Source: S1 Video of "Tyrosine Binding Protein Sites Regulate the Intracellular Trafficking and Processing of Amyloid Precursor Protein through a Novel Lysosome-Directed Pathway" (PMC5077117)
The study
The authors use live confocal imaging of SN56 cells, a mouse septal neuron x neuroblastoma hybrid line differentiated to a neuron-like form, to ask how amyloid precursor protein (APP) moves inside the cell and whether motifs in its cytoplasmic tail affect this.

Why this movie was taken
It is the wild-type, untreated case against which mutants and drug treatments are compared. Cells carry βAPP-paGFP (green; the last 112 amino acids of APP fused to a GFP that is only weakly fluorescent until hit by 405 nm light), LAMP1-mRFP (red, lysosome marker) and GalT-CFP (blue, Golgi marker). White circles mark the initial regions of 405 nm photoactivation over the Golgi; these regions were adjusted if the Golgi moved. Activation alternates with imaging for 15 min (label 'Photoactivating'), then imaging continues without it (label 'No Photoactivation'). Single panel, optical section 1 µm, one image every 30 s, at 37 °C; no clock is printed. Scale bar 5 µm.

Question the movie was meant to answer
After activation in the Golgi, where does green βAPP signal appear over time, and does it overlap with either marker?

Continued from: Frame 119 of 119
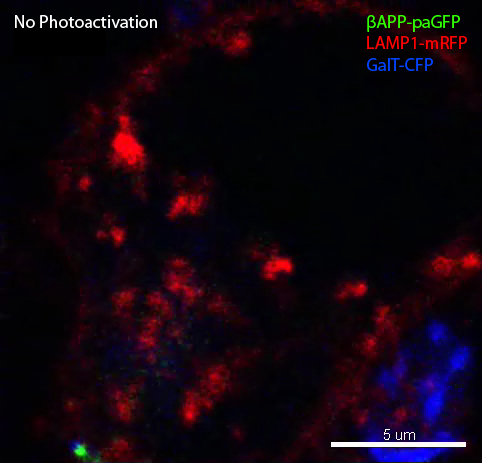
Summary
The SN56 cell passes APP through its Golgi, where sorting decides whether the protein goes to the cell surface or to endosomes and lysosomes. At the start no βAPP was detectable. Activation filled much of the GalT ribbon by 3.5 min, and from 5.5 min, as the section changed depth, a LAMP1 body inside the Golgi ring was seen carrying βAPP. That overlap dropped out when the section moved at 10.5 min, but otherwise lasted until about 18 min. Golgi βAPP peaked at about 7 min and fell by about a third before activation ended. The label changed at about 19 min by frame count; images may have been closer together during activation, or the pulse longer than 15 min. In the chase, βAPP signal halved in about 8 min, and a site at the ring's lower end held βAPP and LAMP1 together from about 25.5 to 50 min before fading. By 59 min the main Golgi was almost empty. Export without replacement, with cleavage or degradation after delivery, is the likely main cause. GalT held level for the first 5 min of chase while βAPP fell by a quarter, and the Y709A, Y738A and DCP-LA movies kept half their signal for about 25–30 min, so bleaching alone is unlikely; depth and display settings could still contribute. GalT's earlier fading was probably local bleaching by 405 nm light, since the neighbour's Golgi stayed bright. LAMP1 compartments kept moving and regrouping throughout.

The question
The movie answers partly. βAPP appears first with GalT, then beyond it along the nucleus-facing rim and inside the ring, probably in trans-Golgi membranes. It overlaps LAMP1 beside the Golgi (frames 12–21, 23–41 and 52–100). One small LAMP1 body about 2.7 µm from the ribbon also carries βAPP (frames 50–67), moving about 1.7 µm toward the Golgi, while the large distant LAMP1 bodies show none convincingly. This supports transfer to nearby late endosomes or lysosomes, but no carrier was followed into one. Earlier work with the same method found about a third of activated βAPP with LAMP1 after 15 min, and signal confined to the Golgi when transport was blocked, which argues against much stray activation (PMC4237969). Stacked membranes within the 1 µm section could still produce overlap here. Frames 44–119 show loss from the Golgi without matching lysosomal gain. The tag is on the cytoplasmic tail, so cleavage soon after delivery could hide that gain, but the fate of the lost protein is unresolved.

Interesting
1. LAMP1 compartments touching the Golgi differ: one in the ring carries βAPP, while others pressed against the ribbon largely do not (frames 21 and 32). Some may be competent to receive cargo at trans-Golgi contact sites. Confidence is moderate; fast volume imaging with TGN, Rab7 and acidity markers would test this.

2. An outlying GalT patch keeps compact βAPP, which even brightens, after the main Golgi empties (frames 107–119). It may be a Golgi fragment with slow export, or a place where βAPP gathers. The retention is clear, but the cause is uncertain, and movement into the section could explain the brightening. Activating the fragment and ribbon separately, with a TGN marker, would compare their export.

3. The large LAMP1 cluster splits along the border into scattered smaller bodies (frames 32, 70 and 119). Lysosomes may be redispersing, perhaps because of light stress. Confidence is low to moderate because depth changes. Volume imaging with and without 405 nm light, and with nocodazole, would test this.

